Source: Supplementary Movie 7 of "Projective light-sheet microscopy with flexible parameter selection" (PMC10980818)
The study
The authors develop "props", a light-sheet method in which a camera's rolling shutter selects a slab of the sample, of chosen thickness and depth, and projects it into a single image. They test it on cultured cells, zebrafish and Drosophila.

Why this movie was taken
It applies the method, on an oblique plane microscope, at several depths of one live Drosophila embryo. The embryo expresses jGCaMP7s-CAAX, a membrane-targeted calcium sensor (brighter when calcium rises), driven in the mesoderm, which includes muscle, by Mef2-Gal4. It is held under a coverslip in halocarbon oil. Three grey panels show projections labelled -5 µm (top left), 0 µm (top right) and 5 µm (bottom left), each about 4.2 µm thick. Bottom right is their overlay: -5 µm magenta, 0 µm green, 5 µm cyan. Imaging speed is about 2 Hz; a clock in seconds is printed in each panel. Scale bar 50 µm. The file may repeat or hold some frames.

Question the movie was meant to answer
What does the sensor signal look like at each of the three depths, and does its brightness, shape or position change over time?

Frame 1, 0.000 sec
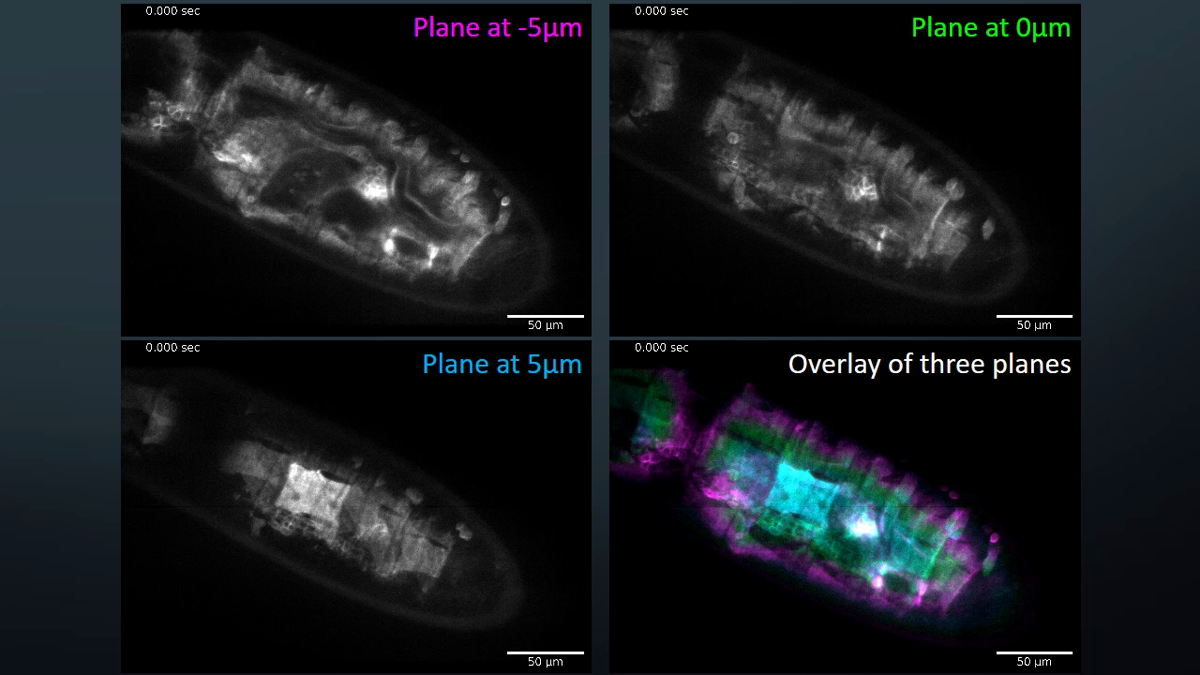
The muscle system of a late Drosophila embryo is on view: each larval body-wall muscle is a single multinucleate fibre made by myoblast fusion, and about 30 of them repeat in most abdominal half-segments. In such muscle, motor-neuron glutamate or, earlier, intrinsic activity depolarises the membrane, calcium enters and is released from the sarcoplasmic reticulum, and the fibre shortens. The tethered jGCaMP7s reports calcium near membranes, so the experiment can ask whether muscles at different depths activate together, in sequence or not at all, and whether they move.

The body-wall musculature already looks segmentally organised. The 5 µm slab grazes broad, side-by-side muscle blocks, probably nearest the coverslip, whereas the -5 µm slab cuts deeper, showing a scalloped body-wall rim around curved interior outlines that are probably gut with its visceral muscle. A separate group beyond a gap may be head or pharyngeal muscle.

One block at 5 µm is much brighter than its neighbours, with sharp segment-like borders, which suggests that its fibres have raised calcium, perhaps mid-contraction. Compact bright clusters also lie deeper. A single frame cannot separate high calcium from stronger expression or more membrane in the slab; a rise and fall over the coming seconds would.

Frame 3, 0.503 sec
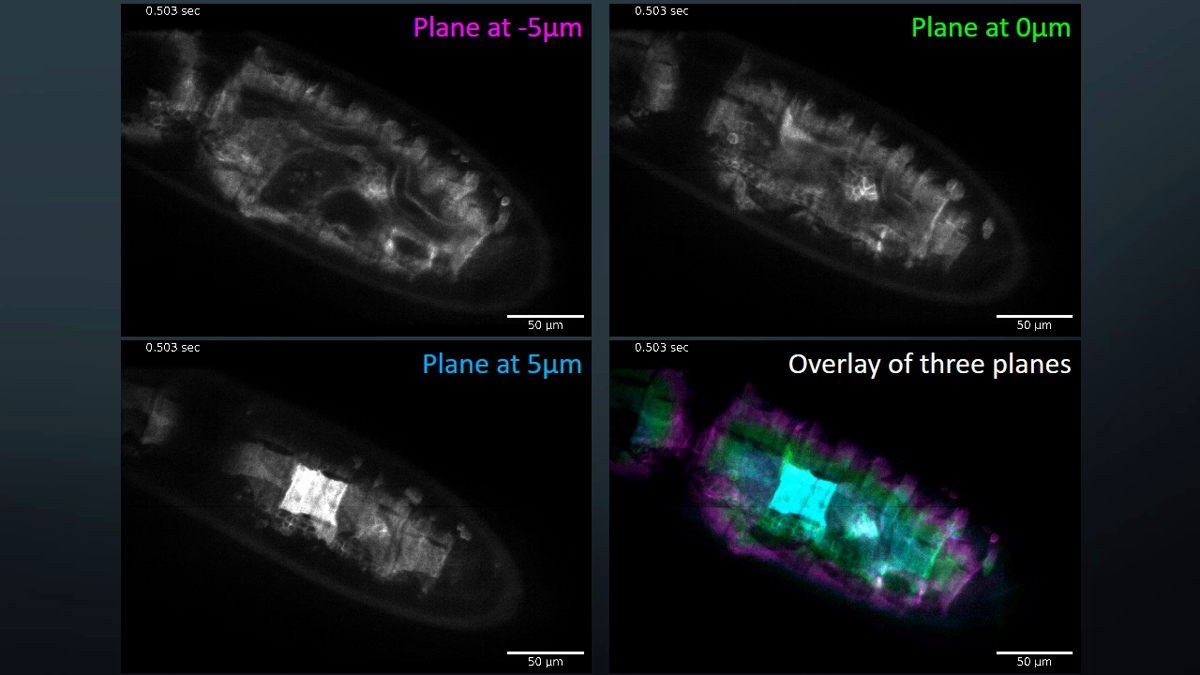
Calcium is rising in one muscle block while its neighbours stay quiet. Over half a second the 5 µm block, already the brightest, brightens by about 30%, and the fibres on either side of it do not. Expression and membrane content cannot change this fast, so the earlier doubt now leans towards real activation, with depolarisation probably still driving calcium entry and store release. A wedge at the block's edge brightens at 0 µm too, so the active fibres probably curve down around the body wall. The sharp borders fit separate motor drive to each group, without free spread of calcium between fibres.

Shortening is probably starting at the same time: the block goes from about 40 to 36 µm along the body axis, mainly because the border facing the gap moves in by about 3 µm.

At -5 µm everything dims, including the muscle-free haze, by about a quarter, so most of that change is loss of light or bleaching rather than calcium. The central compact cluster falls further, by about 40%, so calcium decay or a small depth shift may add to it there.

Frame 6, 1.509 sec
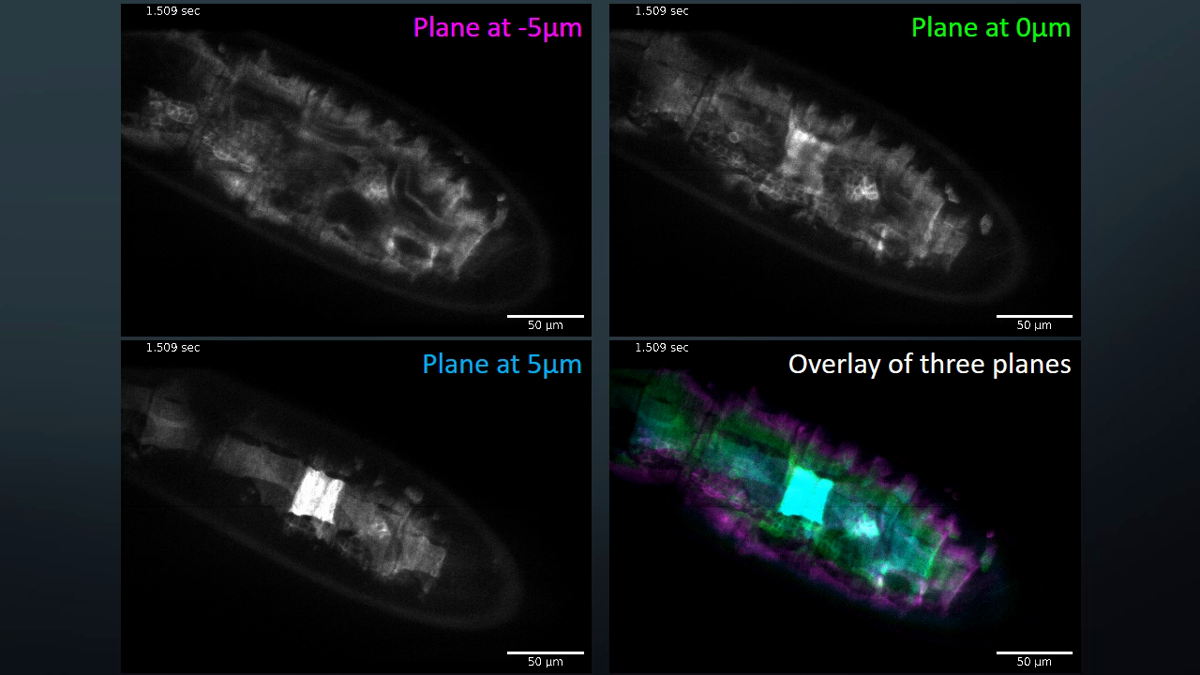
The active segment is now contracting. The bright block at 5 µm shortens step by step along the body axis, from about 40 µm at the start to 27 µm, or roughly 30%, mostly because the border facing the gap is drawn inward. This supplies the mechanical half of the calcium rise: calcium probably frees troponin-tropomyosin inhibition and lets myosin pull on actin. The neighbouring block on that side lengthens without brightening, as expected if relaxed muscle is passively stretched by its contracting neighbour. Calcium has not visibly passed to another segment, so a peristaltic wave is not shown.

At 0 µm, the wedge widens into a bright block, perhaps as more of the active fibres enter this depth by thickening or bending; light from the slab above could add to it.

The gap closes as faint, creased tissue fills it, so I now read it as a probable body-wall fold rather than a boundary with separate head muscle. At -5 µm, one dark interior chamber loses its outline while the end of the trunk opposite the gap barely moves, suggesting that contraction shifts the viscera locally.

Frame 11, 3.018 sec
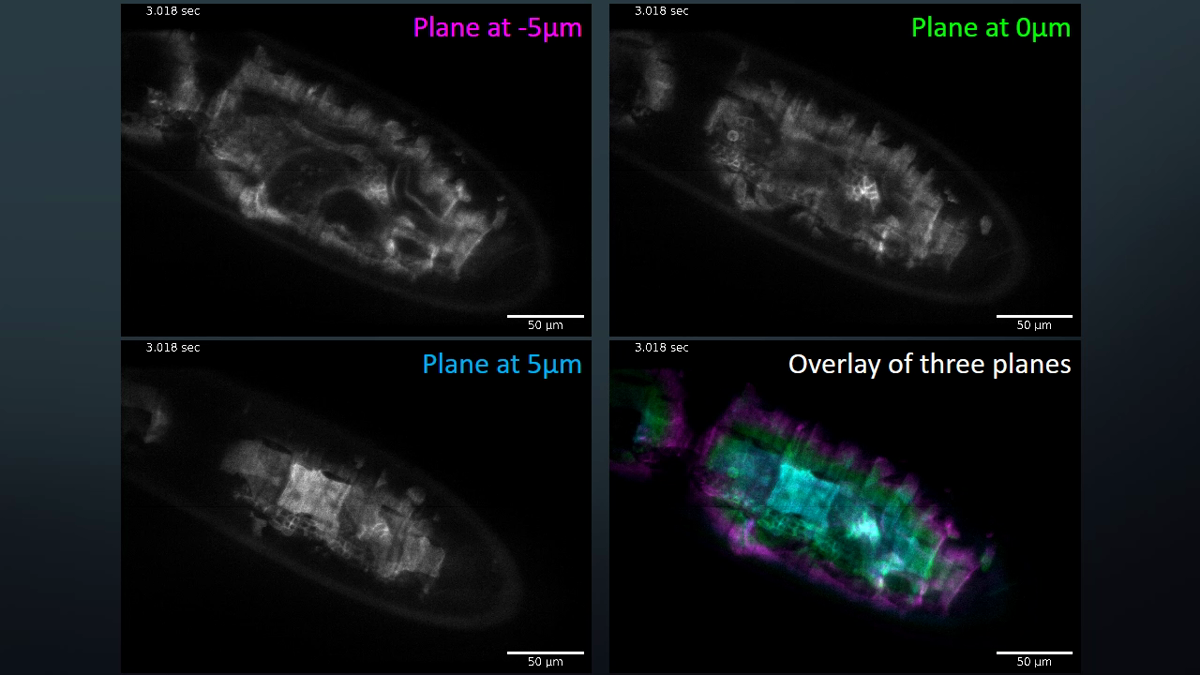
The active segment is relaxing: calcium falls and the contraction reverses. The block at 5 µm dims in every frame after 1.5 s but is still short at 2.0 s. By 2.5 s it has lengthened abruptly, and it changes little more by 3.0 s. SERCA pumps are probably returning calcium to the sarcoplasmic reticulum, so myosin lets go of actin. The block stays brighter than its neighbours after lengthening, perhaps because jGCaMP7s releases calcium slowly.

At 0 µm the block nearly disappears as the fibres extend, consistent with active muscle bulging or bending into that depth, though less light from above would also contribute.

The gap-side neighbour shortens again without clearly brightening, which supports passive stretch and recoil. The body-wall fold reopens as the tissue beyond it moves away, and the lost chamber regains its round outline at -5 µm, so the visceral displacement was reversible. No other segment lights up, making this an isolated twitch so far, while the compact cluster at 0 µm stays bright independently.

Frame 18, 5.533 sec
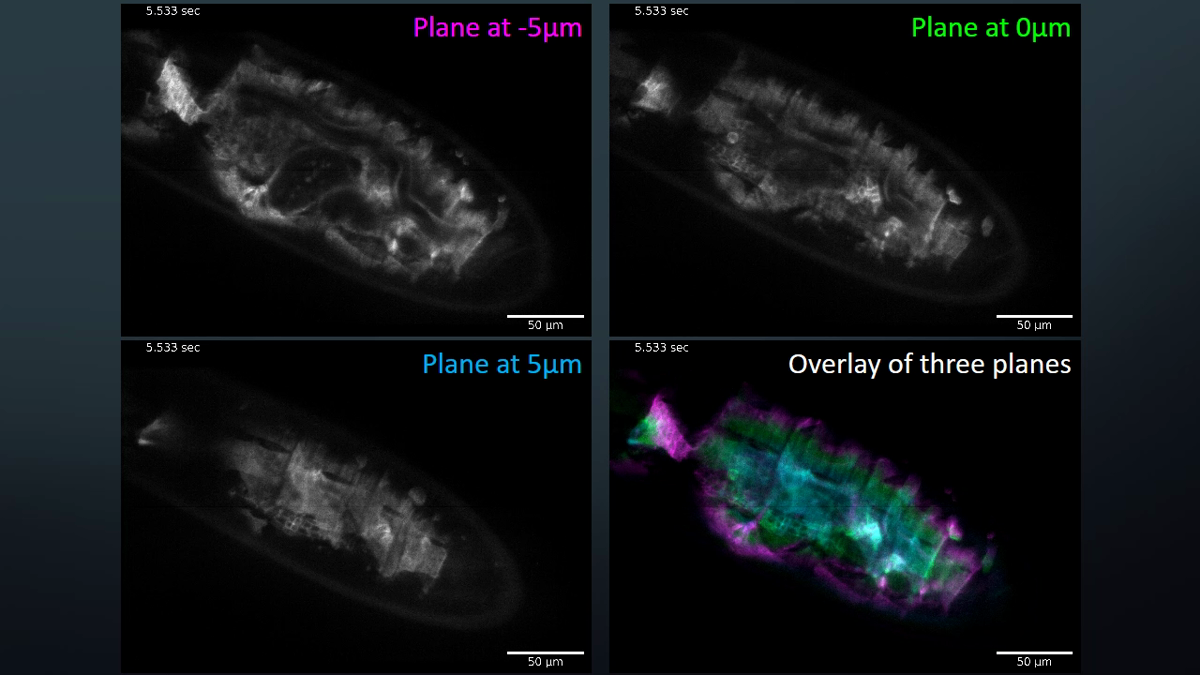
A second muscle group now fires on its own while the first finishes recovering. Beyond the gap, the tissue stays dim until 4.5 s, brightens at -5 and 0 µm by 5.0 s while drawing into a wedge, and by 5.5 s is brighter still, its tip pulled toward the body-wall end. Calcium entry is probably driving contraction here too, although sliding into the slab could add brightness. The muscle block between the two groups stays dim, so this is not a wave passing segment to segment; sporadic activation fits better, as in other late embryos before coordinated peristalsis matures. Such independent firing also reopens the head-muscle reading that I had set aside.

The first block keeps fading at 5 µm until it nearly matches its neighbours, with little change in length, so the sensor signal outlasts the shortening. A small rim patch near the opposite end also flares by 4.5 s, then dims at -5 µm. The inner chambers flatten and shift by 5.5 s, probably pushed by the new contraction.

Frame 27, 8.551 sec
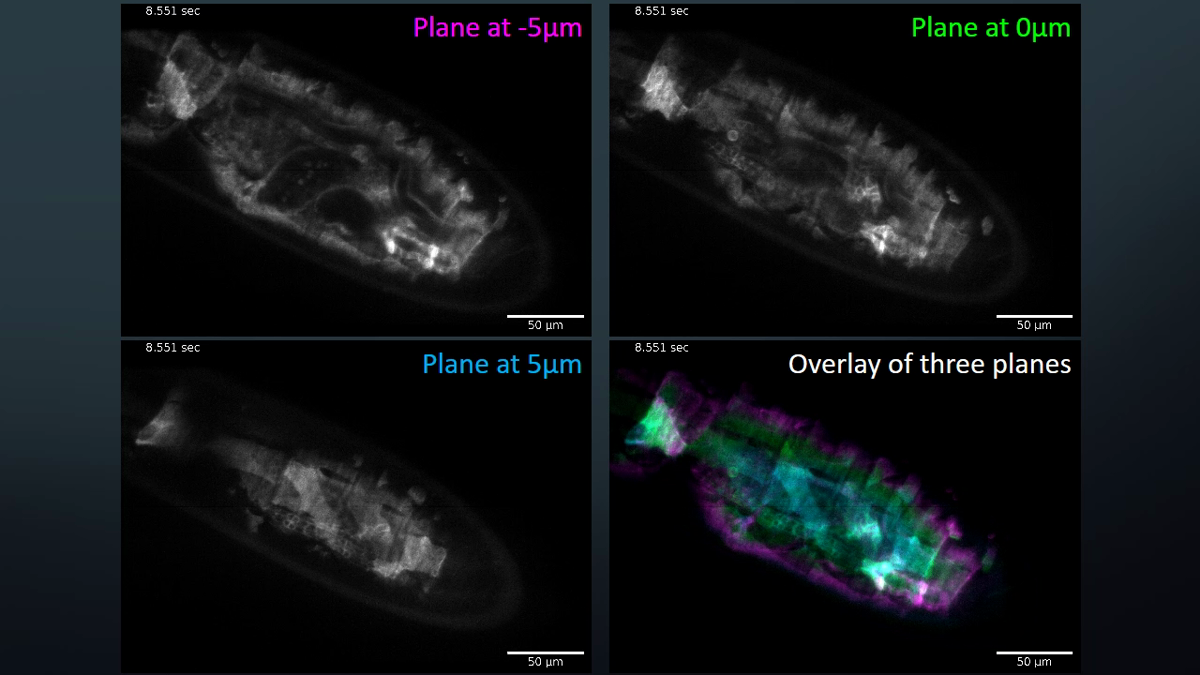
Activity is now scattered across several small muscle groups, each on its own schedule. Near the body-wall end opposite the gap, the compact cluster along the rim flares by 6.5 s at 0 µm, is also much brighter at -5 µm by 7.0 s, and stays bright to 8.5 s. This longer signal probably reflects repeated drive or slow sensor decay, although tissue moving into the slabs could add to it.

In the first block, a band running obliquely across it brightens at 5 µm by 7.0 s while the corners on either side stay dim. The first twitch filled the whole square block, so this is probably a different, oblique muscle lying over or under those lengthwise fibres, with its own motor drive. It shows no large shortening. Another patch near the far end brightens there by 8.5 s. No orderly front links these sites.

Beyond the gap, the wedge stays bright, especially at 0 µm. Dim tissue beside it spreads into view at -5 µm by 8.5 s, narrowing the gap, probably as unactivated body wall shifts or re-extends. The bright rim patch at the gap-side end fades.

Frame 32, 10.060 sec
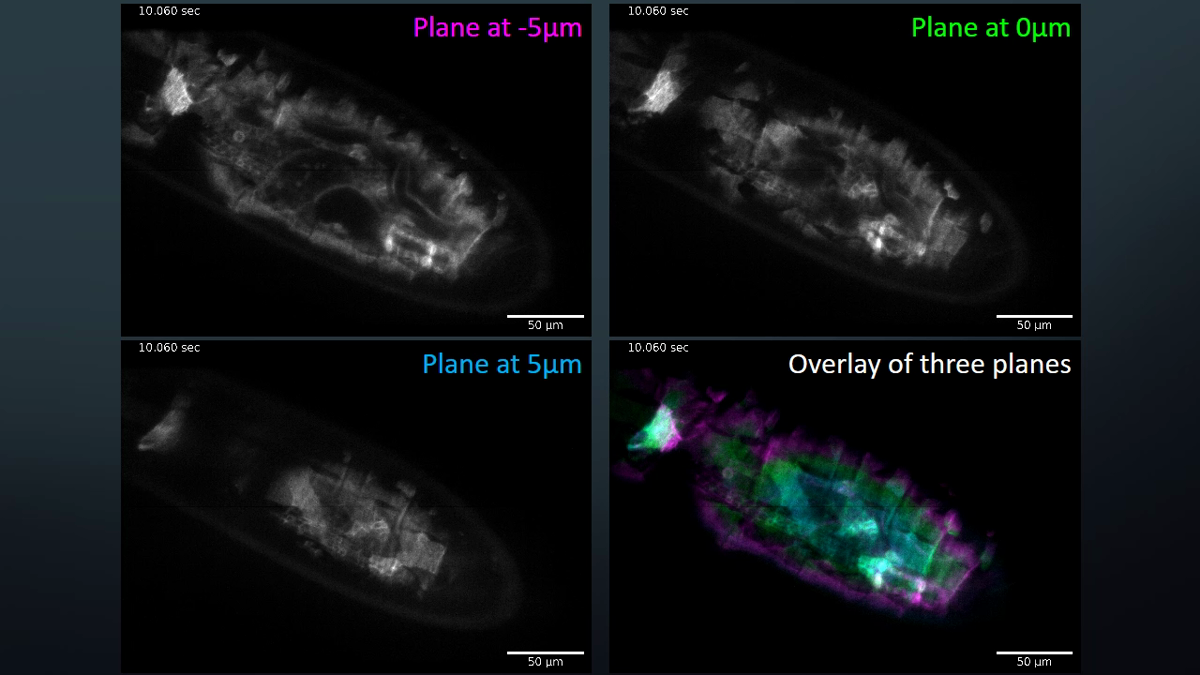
The body wall on the gap side sinks away from the coverslip, and the depression moves into the trunk. Until 8.5 s its low point lies at the gap. By 9.1 s the gap-side neighbour has largely left the 5 µm slab and the deepest point sits at its border with the first block, roughly 50 µm further along, where it stays to 10.1 s. A small ring-shaped cell or vesicle, seen at 0 µm at 8.5 s, now appears at about the same place at -5 µm, and a segment block with dark clefts sharpens at 0 µm, so this is tissue displaced in depth.

The first block dims at 5 µm while its gap-facing edge brightens at 0 µm. Its signal added over the three slabs does not rise, so displacement explains this better than new calcium entry.

Beyond the gap, the wedge stays bright at 0 and -5 µm. Its sustained contraction may be pulling on the wall or pushing fluid into the trunk. The opposite end barely moves, which argues against whole-embryo focus drift; the rim cluster there stays active. A depression that advances by one block could be the start of a travelling wave, but a single step does not establish one.

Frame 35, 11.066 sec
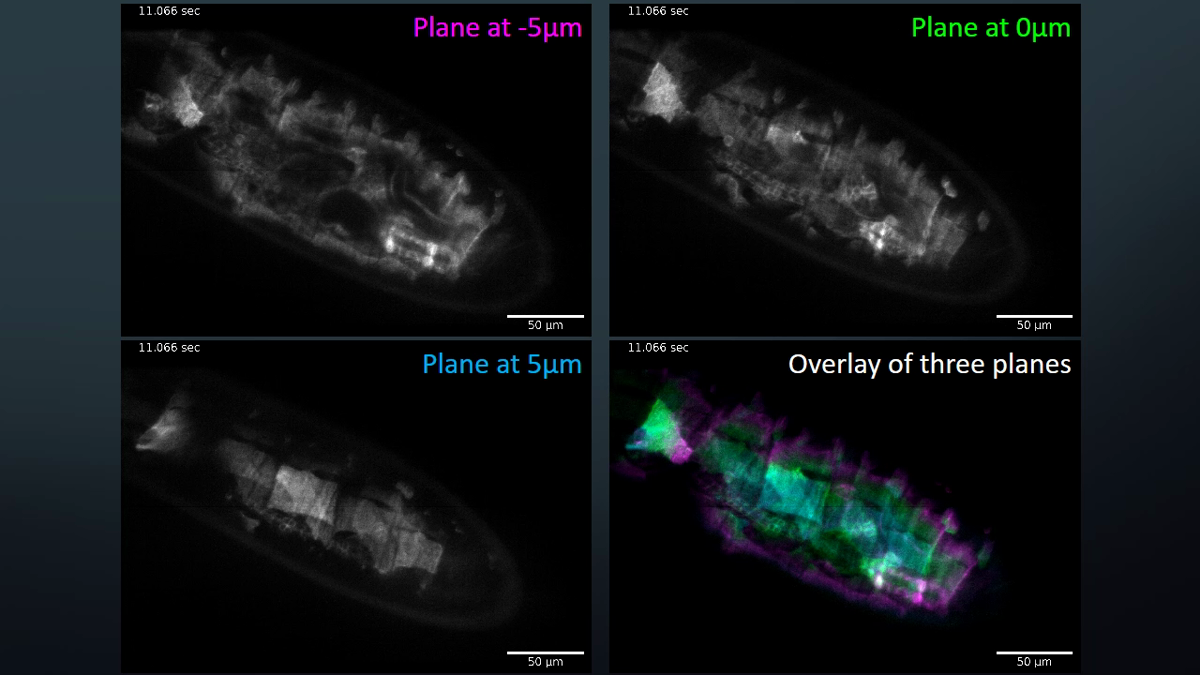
The depression moves on: gap-side muscle springs back toward the coverslip while a new crease opens at the far border of the first block. Through 10.6 s the low point stays at the near border of that block. By 11.1 s the gap-side muscle has abruptly returned to the 5 µm slab with sharp borders, and a dark crease crosses the wall on the other side of the first block, about 50 µm further from the gap. This second step in the same direction suggests a wave passing along the trunk, probably of sequential muscle contraction; a pulse of internal fluid could also lift and lower the wall in turn.

The first block's lengthwise fibres flare at the same moment. Their signal added over all three slabs rises by about a third within half a second, so calcium really increases and repositioning is not enough, although the block is not visibly shorter.

The wedge beyond the gap dips in brightness at 10.6 s but is bright and as large as before by 11.1 s, so the wall does not return because the wedge relaxed. The ring-shaped cell fades from -5 µm and reappears at 0 µm, and at the opposite end the deeper cell clusters disappear from 5 µm, as expected if tissue shifts in depth along the whole trunk.

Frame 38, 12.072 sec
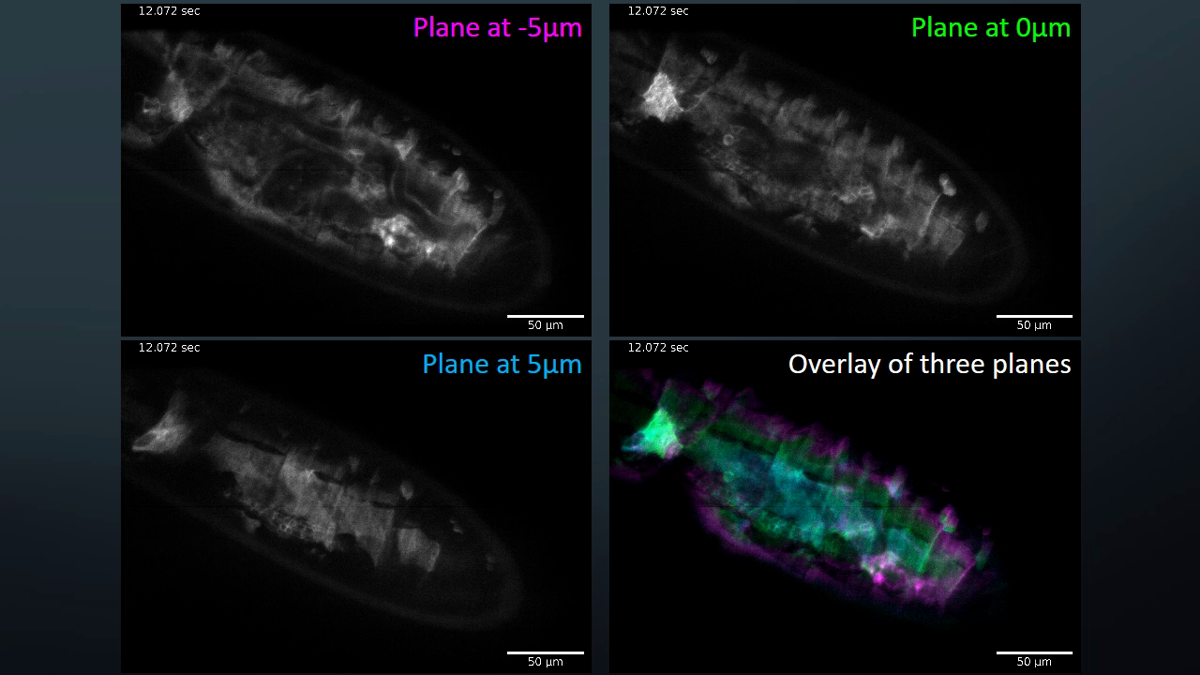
A wave of body-wall indentation is travelling along the trunk, away from the gap. The crease deepens at the far border of the first block at 11.6 s; by 12.1 s that border has closed and the crease lies one block further on, between the middle muscle and the end block. Since 10.6 s it has crossed about 90 µm in 1.5 s, while the muscle behind it rises back into the 5 µm slab and joins into a nearly continuous sheet. Uncoordinated bursts followed by partial waves over several segments are known from late embryos as the motor circuit matures (PMC3631234), so sequential motor drive is the likely cause, though the motor neurons are not seen here.

Calcium follows only in part. The first block loses its extra brightness as the crease moves on, from its gap-side lower part first, and the middle muscle rises by less than a tenth in the three slabs together. Much of the contraction that folds the wall may lie outside these slabs.

The rim cluster dims at 0 µm just as the crease arrives, so it may be pushed out of the slab rather than switched off. The ring-shaped cell is back at 0 µm and a larger round chamber opens at -5 µm as the viscera settle. Beyond the gap, the wedge stays bright and compact.

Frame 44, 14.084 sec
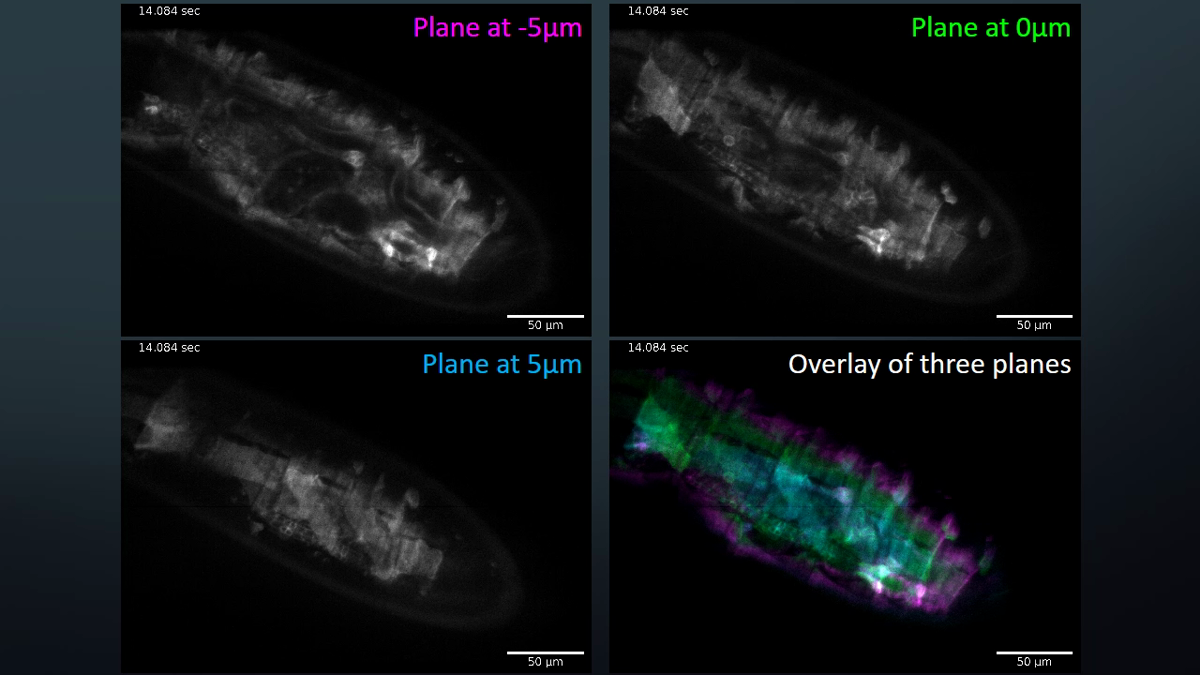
The wave of indentation reaches the body-wall end and dies out, and the muscle beyond the gap finally relaxes. The crease is deepest beside the end block at 12.6 s, largely closed by 13.1 s and gone by 13.6 s, leaving a continuous muscle sheet at 5 µm. The rim cluster is dimmest as the crease passes, then brightens at -5 µm by 13.1 s, with a second spot beside it, and at 0 µm by 13.6–14.1 s. Its dip therefore probably reflects tissue leaving the slabs as much as a fall in calcium.

Beyond the gap, after about 8 s of activity, the compact wedge dims and lengthens toward the trunk at 0 µm by 12.6 s, mostly re-extends by 13.1 s, then fades into a dim rectangular block that nearly meets its neighbour. Calcium is probably being pumped back into the sarcoplasmic reticulum, so cross-bridges release and the stretched wall pulls the fibres out. Its segment-like shape once relaxed suggests body-wall rather than head muscle.

The first block's oblique band flares at 13.1 s and fades by 14.1 s without clear shortening, once the crease has passed. A second round chamber clears at -5 µm as the viscera refill their space.

